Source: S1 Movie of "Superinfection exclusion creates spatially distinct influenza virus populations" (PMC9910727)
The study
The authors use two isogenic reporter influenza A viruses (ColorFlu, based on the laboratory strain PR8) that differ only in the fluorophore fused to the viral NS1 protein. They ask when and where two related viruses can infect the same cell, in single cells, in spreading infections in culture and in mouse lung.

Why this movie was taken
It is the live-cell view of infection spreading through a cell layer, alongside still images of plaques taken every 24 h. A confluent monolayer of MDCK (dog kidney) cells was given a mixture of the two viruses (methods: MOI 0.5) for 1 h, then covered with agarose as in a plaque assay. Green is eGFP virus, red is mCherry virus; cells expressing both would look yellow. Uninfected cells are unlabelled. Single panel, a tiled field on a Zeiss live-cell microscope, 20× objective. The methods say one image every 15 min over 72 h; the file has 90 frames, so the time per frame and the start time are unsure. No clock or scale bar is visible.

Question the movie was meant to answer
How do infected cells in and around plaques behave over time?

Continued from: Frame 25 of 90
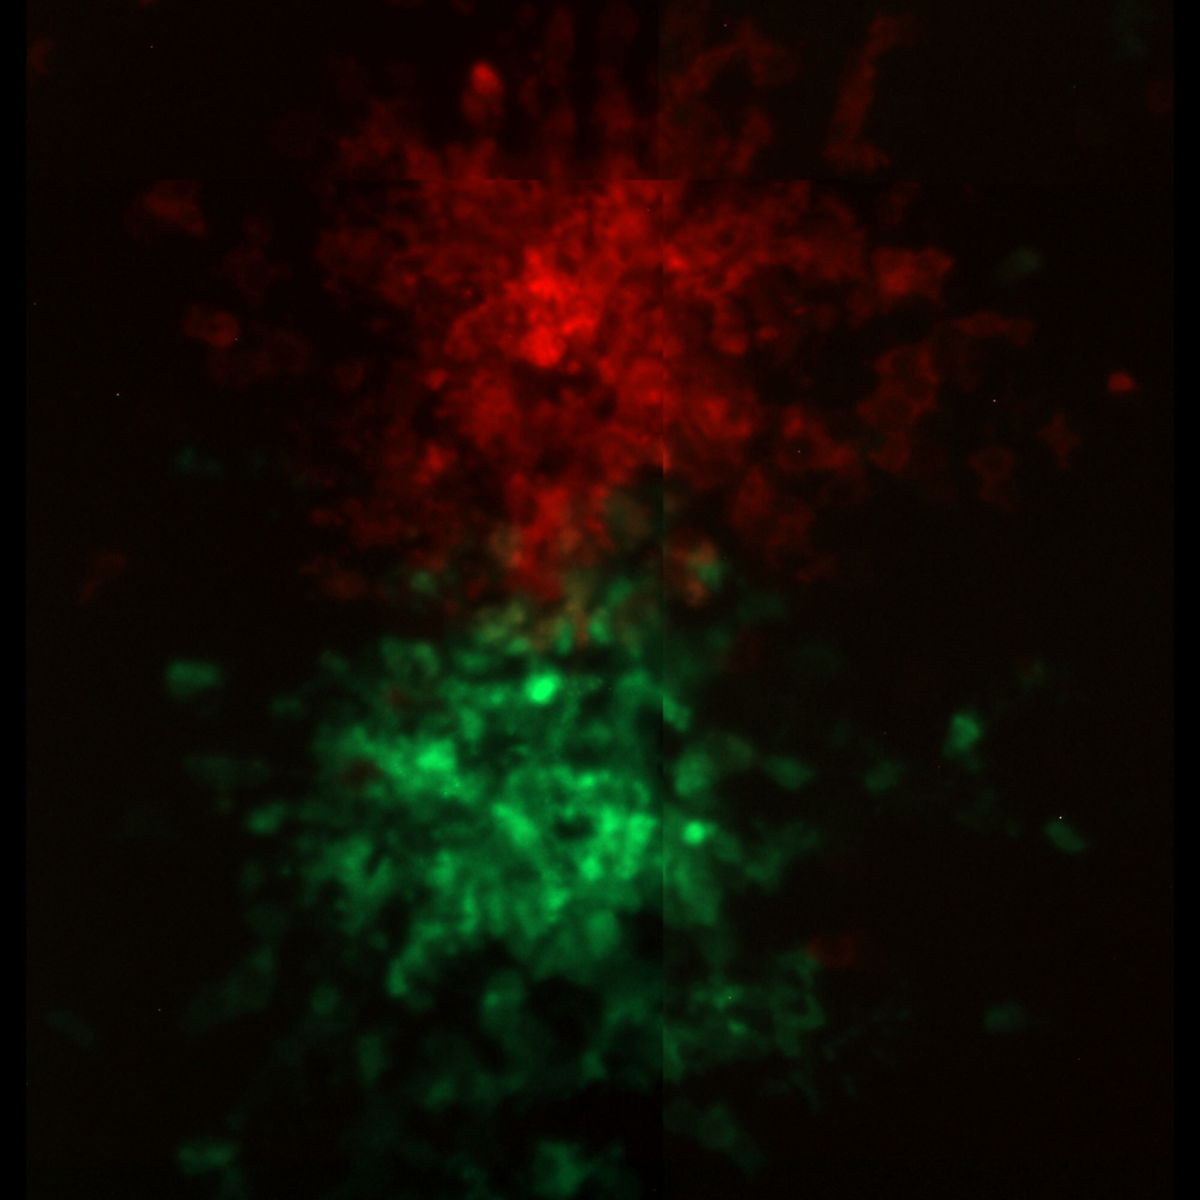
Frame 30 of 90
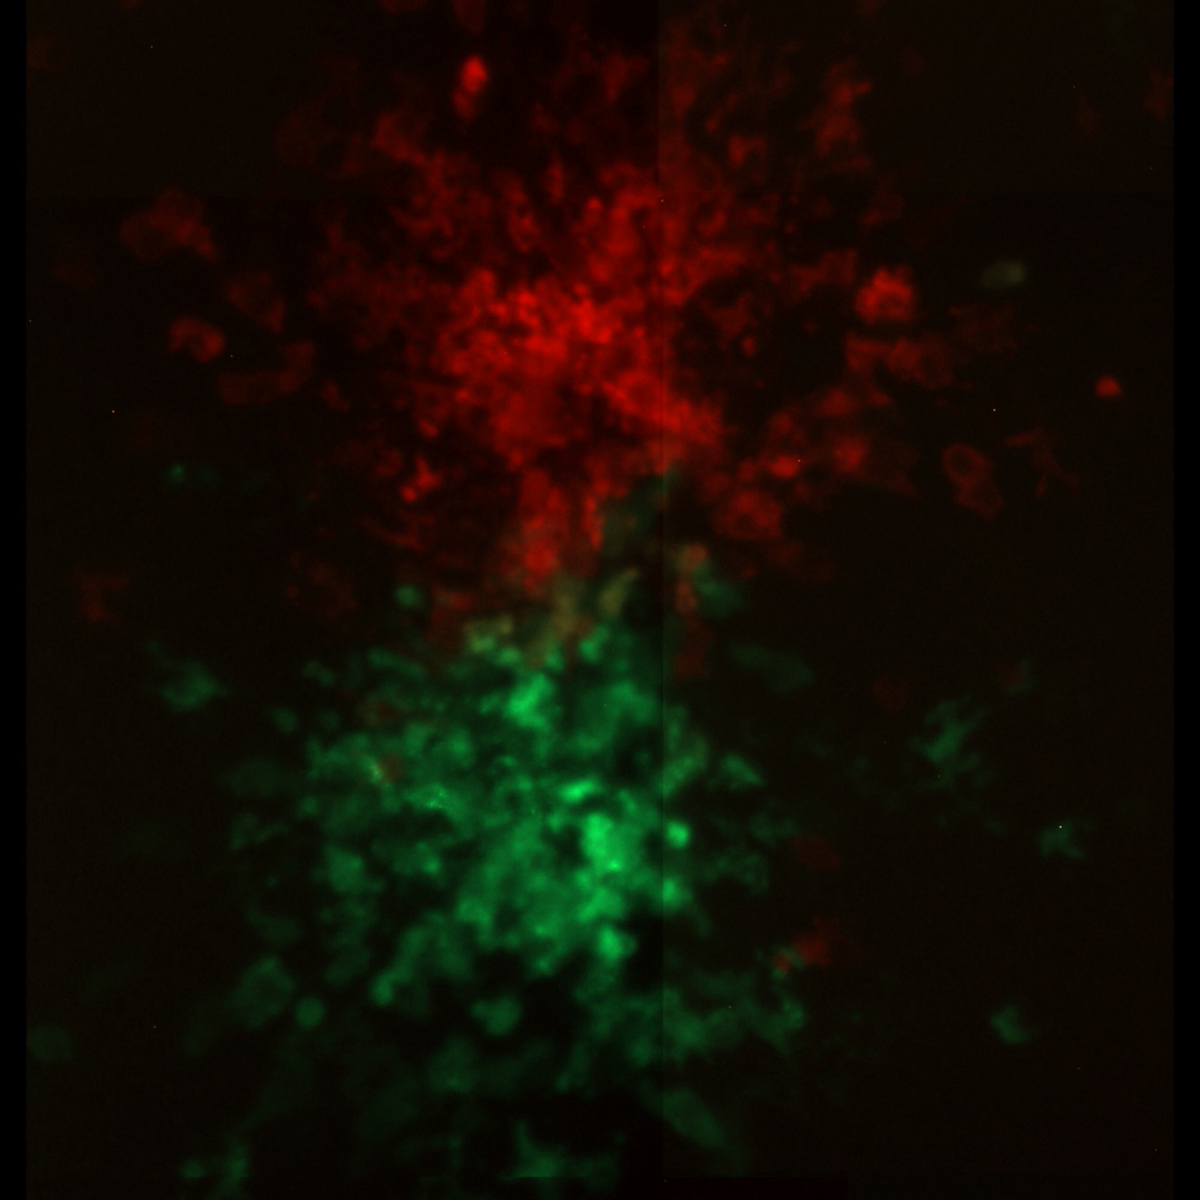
Cells in both foci are still dying, and gaps shift rather than heal. The persistent round eGFP-positive body near the contact zone holds its shape, then loosens over two or three frames into a dimmer, irregular patch, consistent with a dying cell fragmenting or leaking reporter. Two compact eGFP-positive satellites turn ragged sooner, within about a frame. The hole near the seam, earlier squeezed to a slit, opens again, so its neighbours did not seal it. In the mCherry focus, the bright cluster disperses into granular pieces and its gap fills with diffuse signal, but a larger clearing opens on the flank across the seam, probably through detachment or retraction.

At the contact zone, a slender cell carrying both signals brightens, and so does an isolated cell beyond the mCherry focus, where blur from bright neighbours is less likely. Coinfection is therefore probably real, though rare. The earlier candidate still shows separate eGFP-rich and mCherry-rich parts, favouring two cells. mCherry-only cells strengthen beside the eGFP focus, fitting local mixing with cell-by-cell exclusion; at its far margin, one of a touching mCherry-only pair breaks apart while its dimmer partner survives.

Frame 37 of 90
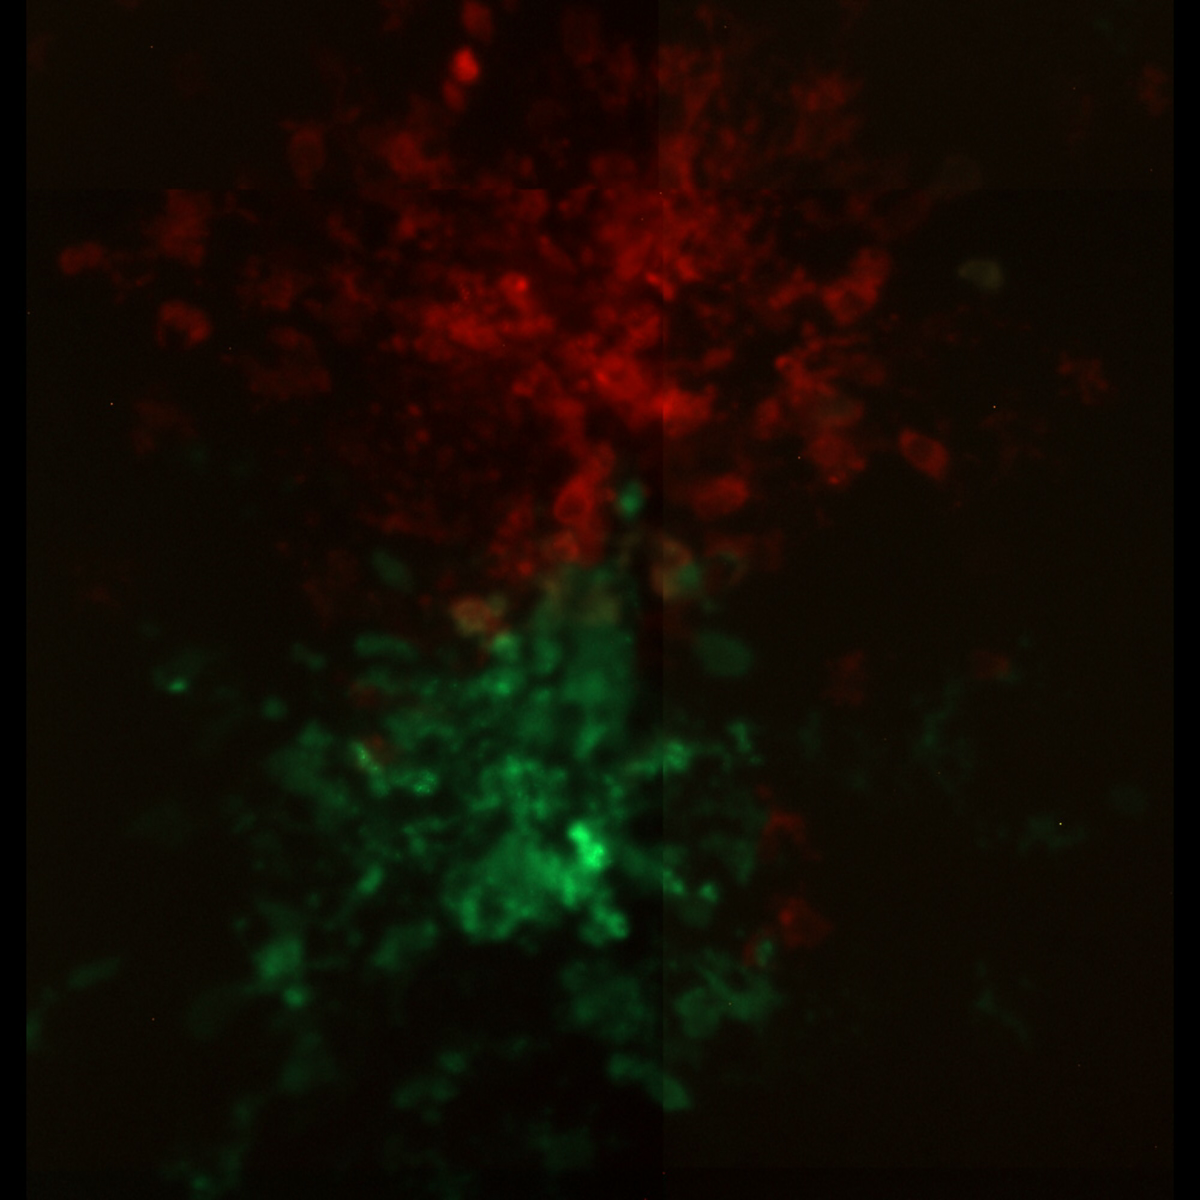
Cell loss is now thinning both foci, and the contact zone is being rearranged. The mCherry focus fades gradually and turns lacy, while a few compact cells near its far margin stay bright. That argues against uniform bleaching and probably means older cells are detaching or leaking reporter. The eGFP focus loses much of its bright interior, leaving one intense cluster above an enlarged clearing. Beyond the mCherry focus, a compact mCherry-positive cell persists, then suddenly becomes ragged, probably dying.

At the contact zone, a dim eGFP-positive wedge against the mCherry tongue shortens over several frames into a small, bright round body, probably retracting, perhaps dying. It shows little mCherry despite mCherry-positive neighbours, fitting cell-by-cell exclusion. Nearby, eGFP-positive cells form a smoother patch, perhaps spreading into space left by losses. A mixed-signal cell brightens and compacts on one flank, but rounding could concentrate its reporters. The isolated double-positive cell persists, strengthening the case for rare coinfection.

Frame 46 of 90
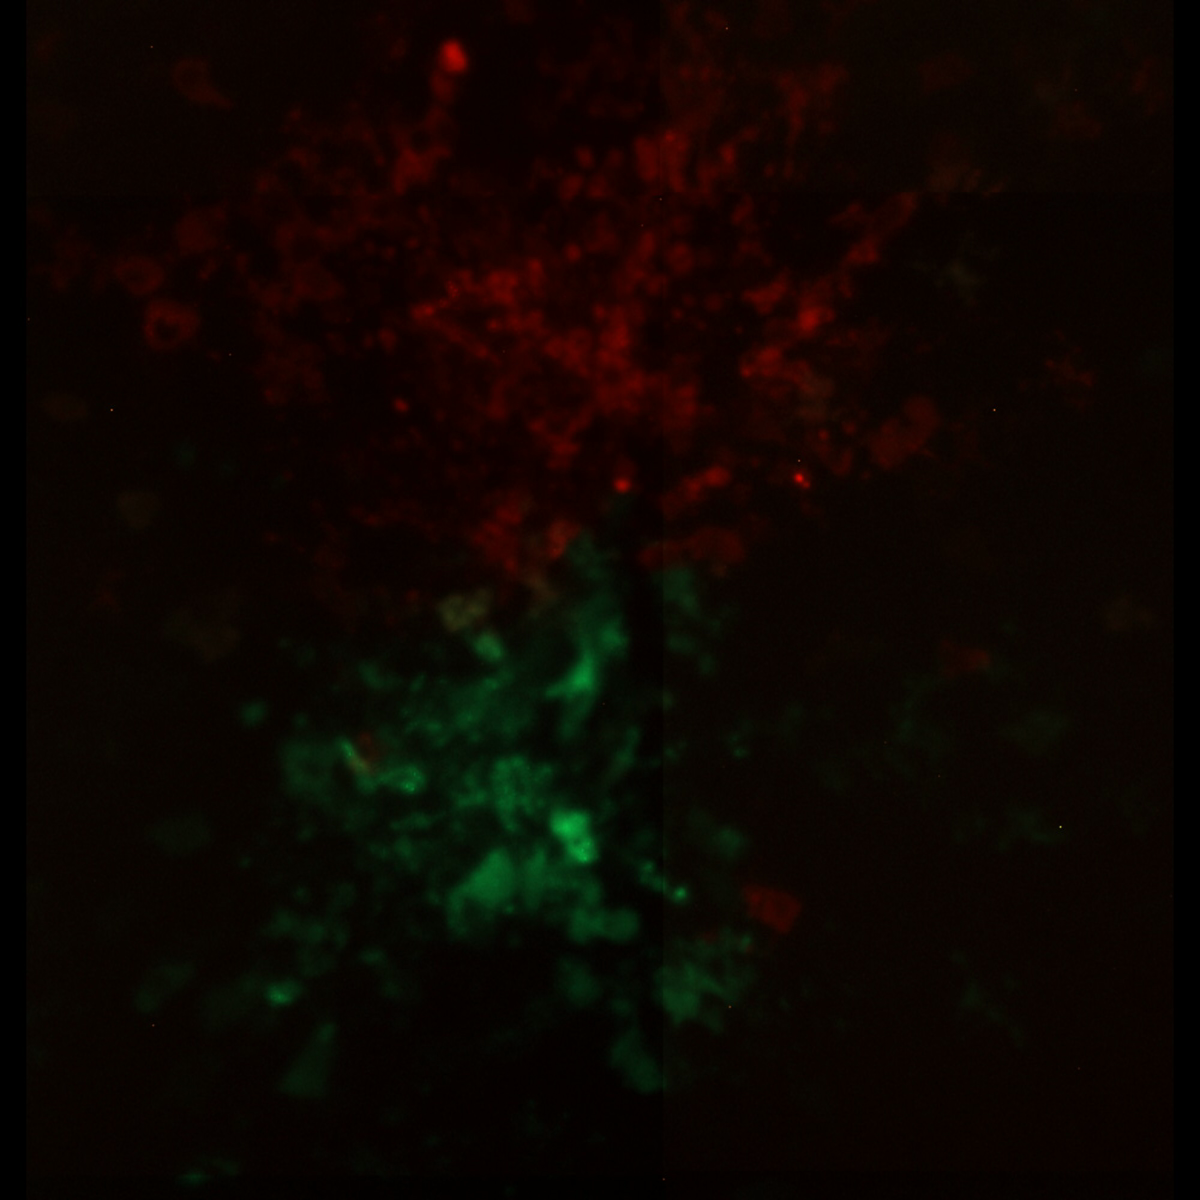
The mCherry focus is breaking down across most of its area: its continuous patches become dim, beaded fragments over the interval, while a compact cell near its far margin stays bright. Probably most of its older cells have died and released their NS1 reporter, though some bleaching could add to the fading.

At the contact zone, the small round eGFP-positive body loosens, spreads and fades, so it was probably dying. The neighbouring mCherry tongue compacts and then largely disappears, leaving a tiny bright remnant. The viruses' boundary is therefore being erased by cell loss, with no visible takeover by either virus. The adjacent eGFP patch draws into a narrow bright streak, perhaps contracting as its neighbours detach.

The flank cell with both signals loses mCherry while keeping some eGFP, and the isolated double-positive cell turns ragged, so coinfected cells seem to die too. Faint mixed-signal cells appear beyond the foci, perhaps late coinfections, but autofluorescence could explain signals this weak.

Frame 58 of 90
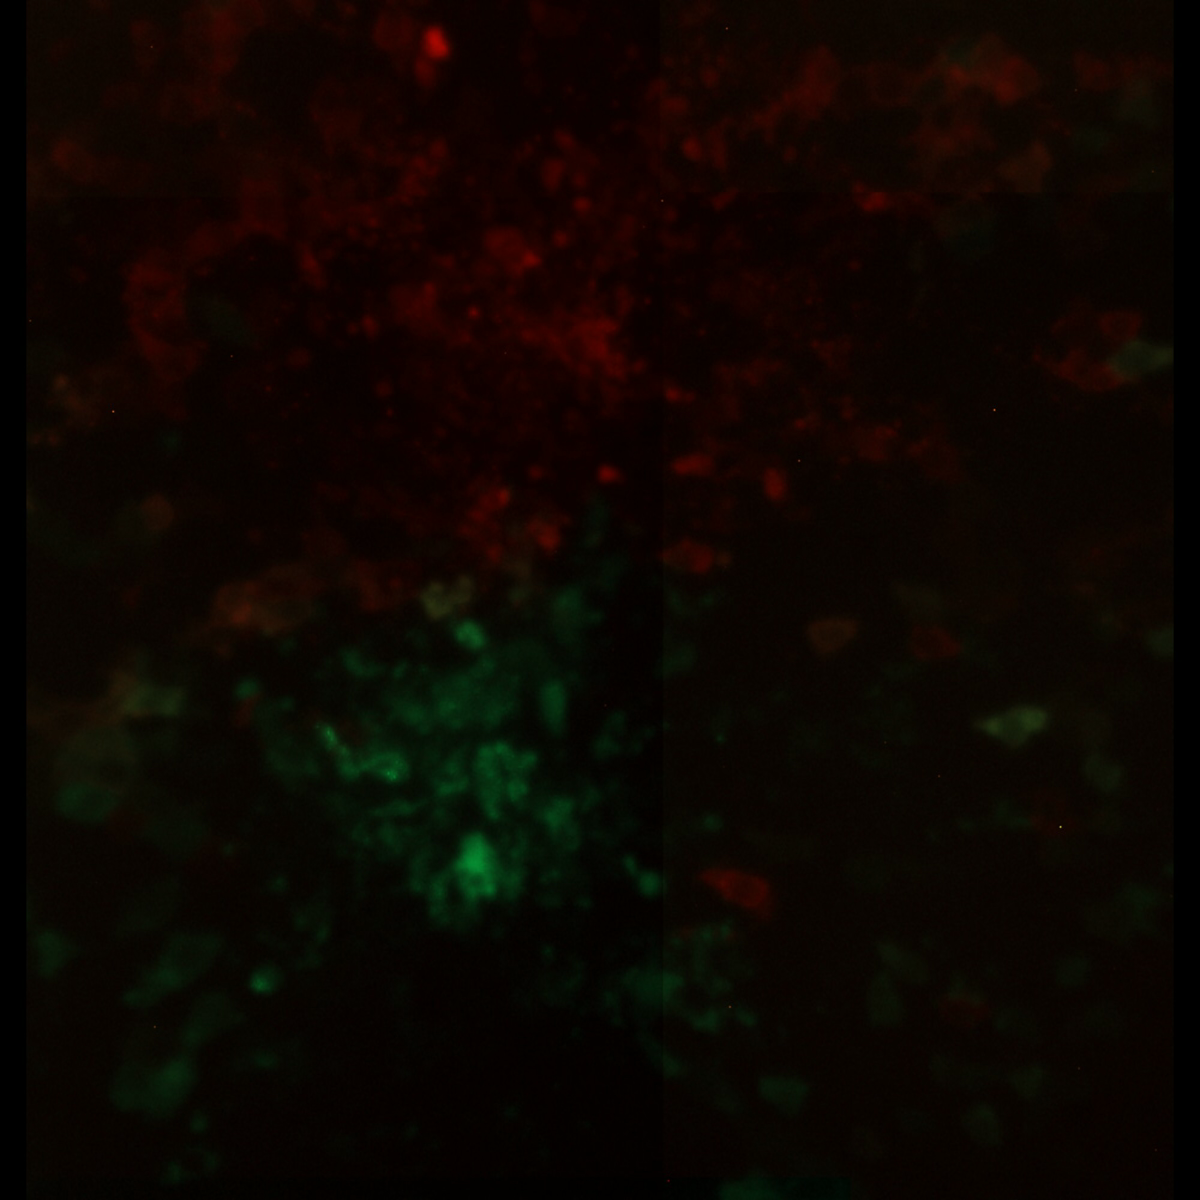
Infection is now most active outside the two original foci, where a new ring of cells switches on NS1 while the centres burn out. Cells that were faint or dark brighten gradually beyond the mCherry focus and along both flanks of the eGFP focus, some expressing one reporter and others both. They were probably infected hours earlier by virus released from the foci.

An isolated cell well away from either focus rises steadily with both signals. That favours true late coinfection over the autofluorescence I suggested, at least for this cell, though the faintest cells remain uncertain. Where both viruses arrive at low density, two may enter a cell before either blocks the other. A double-positive cell also persists at the contact zone.

Inside, the mCherry focus fades into scattered remnants. The eGFP streak broadens, then fades, and one intense cluster dims while a neighbouring patch condenses, probably as dying cells round up or leak NS1. The mCherry-only cell beside the eGFP focus survives, still consistent with exclusion.

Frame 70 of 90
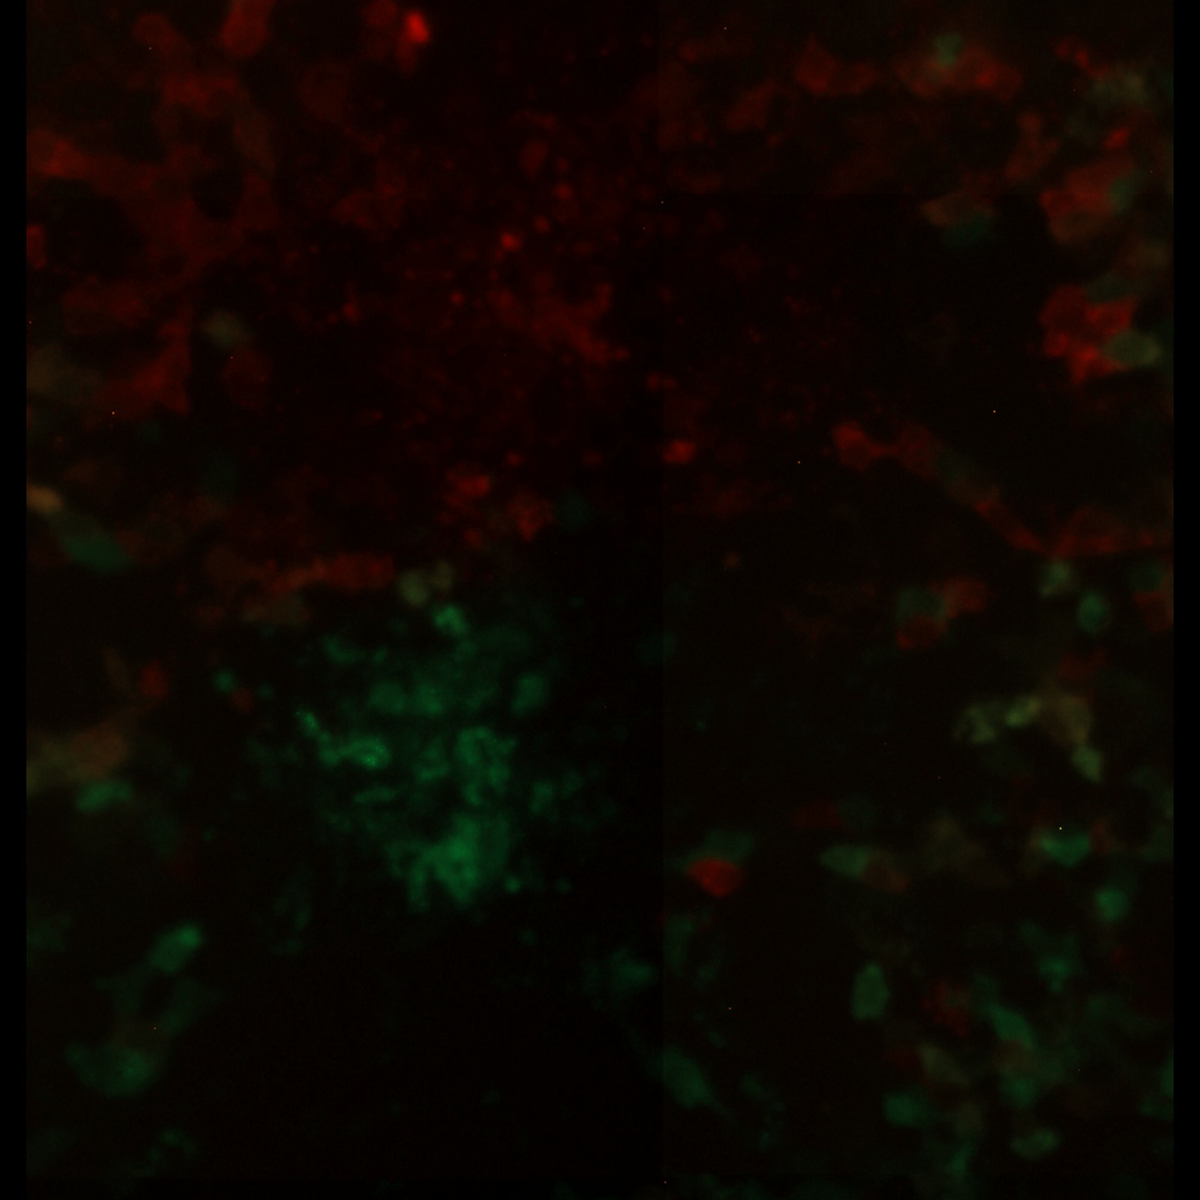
The second wave of infection now dominates, and it is a mosaic of the two viruses. The outlying cells brighten steadily, mostly with mCherry around the mCherry focus and mostly with eGFP on the far flank of the eGFP focus, so each focus probably seeded its own surroundings. Between these territories, single-virus cells sit side by side: an eGFP-positive cell appears against the long-lived mCherry-only cell, which becomes more compact.

The isolated double-positive cell gains mixed-signal neighbours, then breaks into bright speckles over the last two or three frames, probably by apoptosis. It may have released both viruses onto them, although independent arrival is possible. Another mixed-signal cell in the dark region has already become branching fragments. Coinfection looks more common at this sparse outer front, where about a third of bright cells carry both signals, than between the original foci, although glow from neighbours inflates that share.

A slender chain of cells, mainly mCherry-positive with an eGFP-tinged stretch, gradually lights up across a dark region. These may be survivors stretched between clearings, but unlabelled cells there would be invisible.

The centres keep emptying: two compact mCherry-positive cells near the contact zone shrink or vanish within a few frames, and the eGFP cluster dims. The contact-zone double-positive cell survives.

